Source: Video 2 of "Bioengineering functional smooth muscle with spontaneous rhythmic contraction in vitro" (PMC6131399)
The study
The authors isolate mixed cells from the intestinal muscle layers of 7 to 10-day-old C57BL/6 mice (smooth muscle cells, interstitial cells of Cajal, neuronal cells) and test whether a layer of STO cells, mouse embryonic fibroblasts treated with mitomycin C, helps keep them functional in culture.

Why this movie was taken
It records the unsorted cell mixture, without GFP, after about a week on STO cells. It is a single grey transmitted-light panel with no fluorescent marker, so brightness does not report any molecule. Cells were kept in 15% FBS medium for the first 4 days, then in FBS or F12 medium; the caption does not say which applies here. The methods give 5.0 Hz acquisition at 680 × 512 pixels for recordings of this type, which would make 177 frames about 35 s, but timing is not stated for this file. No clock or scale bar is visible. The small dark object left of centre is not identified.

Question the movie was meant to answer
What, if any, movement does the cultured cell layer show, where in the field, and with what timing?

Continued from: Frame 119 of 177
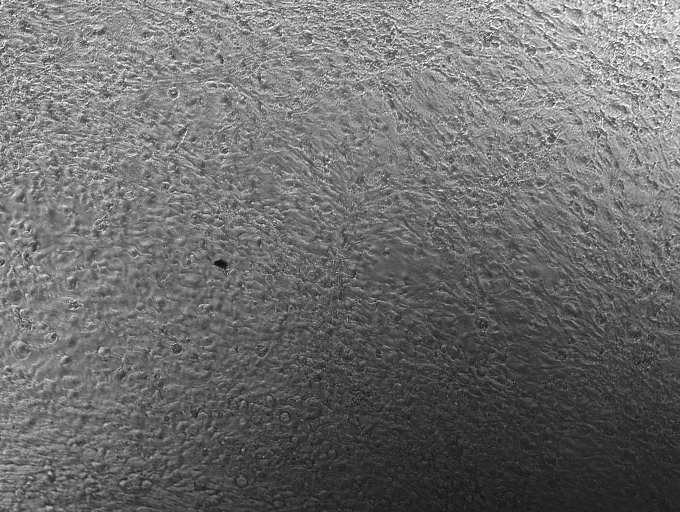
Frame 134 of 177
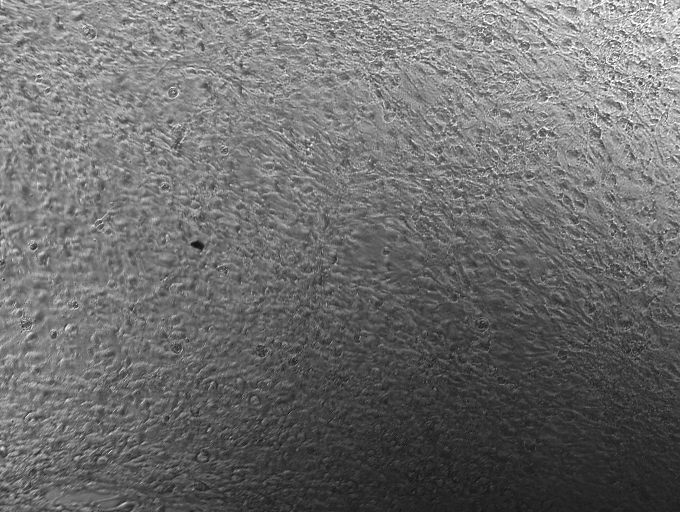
The sheet contracts a sixth time nearly on schedule, and a second pull in another direction then begins before the first has unwound. At frame 121 the lower-left tissue is already smeared almost horizontally and the dark object is starting left with it, but by less. The object shifts left in shrinking steps, and a ring-shaped cell at the lower left travels more than twice as far by frame 127. Onset near frame 121 is about 22 frames after the fifth (roughly 4.4 s at 5 Hz), and the graded movement again points to active muscle at or beyond the lower left.

From about frame 130 the object turns toward the top, moves fastest at frames 132 to 133 and is slowing by frame 134, without yet returning. The upward movement starts across the field within about a frame, exposing anchored cells in place, and an opening is drawn in at the field's lower edge, as in the first two contractions. The upper left now moves up and left while the ring-shaped cell moves up and right, so the sheet also turns slightly. A separate muscle group toward the top has therefore probably fired, as in the first two beats but more weakly. It fires only about 9 frames after the leftward onset, so the two groups seem loosely coupled rather than driven as one unit.

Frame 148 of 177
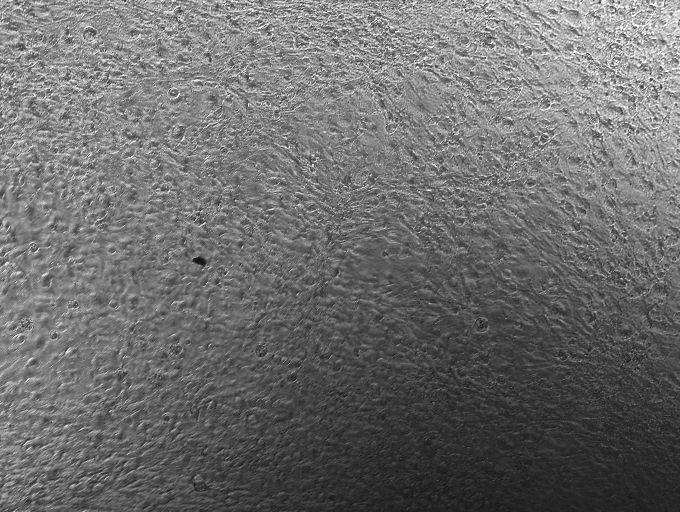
The sheet's upward pull peaks and starts to relax, but a seventh pull toward the left and bottom cuts in before recovery is complete. The dark object is highest near frame 138, then turns toward the bottom while still moving right until about frame 143, much as in the second relaxation. By frame 146 it has reversed leftward and its descent has sped up, with no return by frame 148. Passive recoil could explain the downward part, but probably not the leftward reversal.

Lower-left tissue smears strongly and obliquely at frame 146, the lower-edge opening leaves the field, and the branched anchored cell stays put. That tissue turns left at frame 144, at most a frame ahead of tissue near the object, and the ring-shaped cell there travels more than twice as far. Size rather than timing therefore points to the lower left as the side of the driving muscle.

Leftward onset falls about 23 frames after the sixth, roughly 4.6 s at 5 Hz, slightly later than the 20 to 22 of recent beats. The intervening upward contraction may have delayed excitation or mechanically masked its start. An interval of 24 frames also followed the first upward pull, but only 20 followed the second, so the rhythm is recurrent but not strictly regular.

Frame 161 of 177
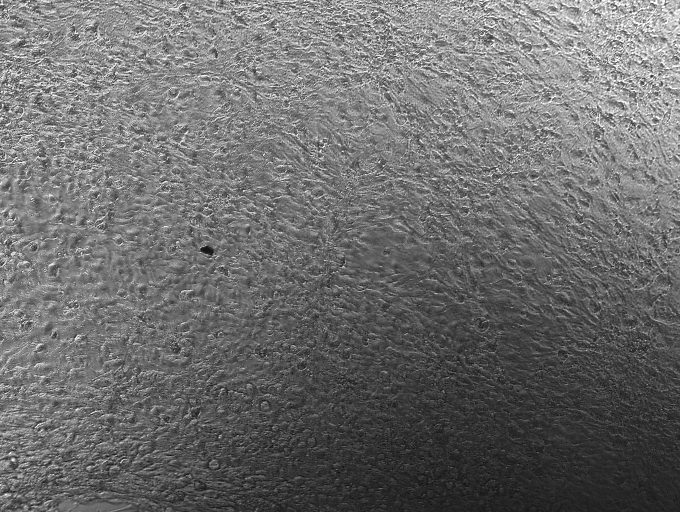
The sheet's seventh pull runs out and the tissue returns toward the right and top, most simply explained by muscle cells relaxing while stretched attachments draw them back. The dark object is furthest left and lowest at about frames 150 to 152. It moves upward fastest between frames 152 and 155, then nearly stops rising by frame 159 while still creeping right. As in the fourth beat, both components of the pull reverse together.

Recovery is again larger at the lower left, where the ring-shaped cell travels over one and a half times as far as the object and the lower-edge opening is drawn back into view. Rounded anchored cells nearby stay put. Because earlier upward pulls also drew in that opening, a weak contraction toward the top could be assisting the return.

The leftward peak falls about 21 to 25 frames after the sixth, roughly 4 to 5 s at 5 Hz. No eighth leftward pull has begun; a similar interval would place its onset near frames 165 to 171.

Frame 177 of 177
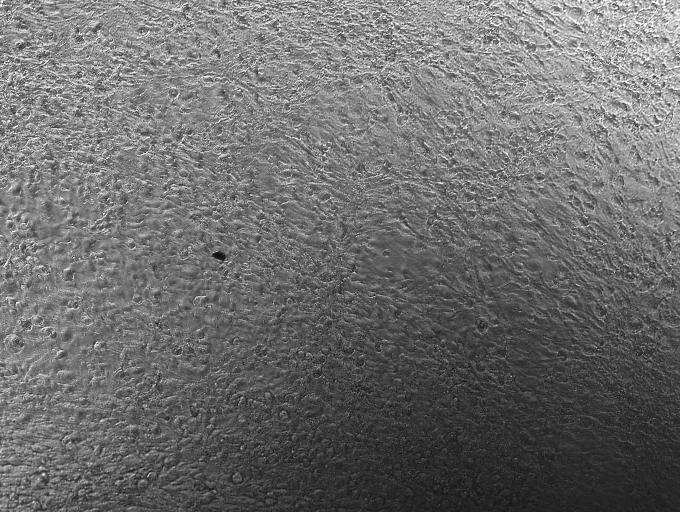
The sheet moves an eighth time, on schedule, but the pull is mainly downward and the tissue then swings right. Between frames 164 and 166 the dark object stops creeping right and is drawn toward the bottom until about frame 169. This onset is about 21 frames after the seventh (roughly 4.2 s at 5 Hz). Neither the object nor the lower-left tissue makes a clear leftward jump, so the pull that drove the earlier beats is weak, redirected or balanced by another.

From frame 169 the object moves right, and by frame 177 it has nearly stopped and edges upward. The ring-shaped cell at the lower left travels about twice as far, carrying the edge opening out of view, while a rounded anchored cell between them stays fixed. The sequence resembles the end of the third and fifth beats, so competing muscle groups probably shape it.

Overall, the lower-left tissue is pulled left at fairly even intervals from the first beat to the seventh, and a separate upward pull joins in only three times. Movement is largest on the left and lower left. This shows that force generation and coordination persist on the STO cells. It cannot identify the pacemaker or show that STO cells were required, which needs labelling, blockers and feeder-free controls.

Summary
The muscle cells form a mechanically continuous sheet. When some shorten, presumably through calcium-activated actomyosin, neighbouring tissue is dragged along, and stretched attachments then help draw it back. Two movements combine. Lower tissue is pulled left, often also down, with onsets near frames 13, 37, 57, 78, 99, 121 and 144 (assuming 5 Hz, about 2.5, 7, 11, 15.5, 20, 24 and 29 s), followed by a mainly downward pull near frame 165 (33 s). A separate pull toward the top joins in only three times, strongly near frames 9 and 37 (2 and 7.5 s) and weakly near frame 130 (26 s). The first two beats therefore contain both pulls, and the next three lack the upward one. Each pull was at least partly reversed, and by frame 177 (35 s) the attached dark object lay close to its starting place. Rounded and branched cells scattered across the field stayed fixed beneath or beside the sheet throughout.

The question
The layer shows repeated, reversible contraction-like movement over the whole field. It is largest on the left and lower left and smallest at the far upper right. Fixed anchored cells rule out drift of the dish or stage (frames 11, 60 and 107), and the blur of the moving sheet is mostly smear along its path. The leftward pulls recur every 20 to 24 frames (about 4 to 5 s, or 14 per minute at 5 Hz); the upward ones are irregular. For comparison, slow-wave-driven contractions in intact mouse small intestine run near 37 per minute (PMC7817771).

The movie answers clearly that the layer moves and does so recurrently. It answers where and when only partly: passive dragging and tissue beyond the field obscure the source, and absolute times depend on the unconfirmed frame rate. Frames 11, 15, 40, 60, 80, 101, 132 and 146 show pulls.

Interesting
The upward pull comes and goes while the leftward rhythm persists. It crossed the field from left to right the first time but started at the upper right the second. Two loosely coupled muscle groups could explain this, or one pacemaker with shifting conduction paths. I am fairly sure of the directions and order, but unsure of the mechanism. Wide-field calcium imaging, with gap-junction, ANO1 and nerve blockers applied separately, would distinguish these.

The sheet slides over fixed cells. If these include STO cells, feeder support might not require firm attachment and could be partly secreted. The sliding is clear, but the cells' identity is unknown, and STO cells may also travel with the sheet. Labelled STO cells, and a comparison of feeder contact with conditioned medium, would test this.

In the leftward pulls from frame 57 on, the whole field starts almost together and is stretched along the pull, so the driving muscle probably lies at or beyond the lower-left edge. After the third and fifth beats the lower left swings right about as fast as it was pulled and overshoots, which hints at an opposing pull rather than recoil alone. I am confident of the movements, less so of their cause. Calcium imaging of a wider field with traction-force mapping, then cutting the sheet, would separate activation from passive dragging.

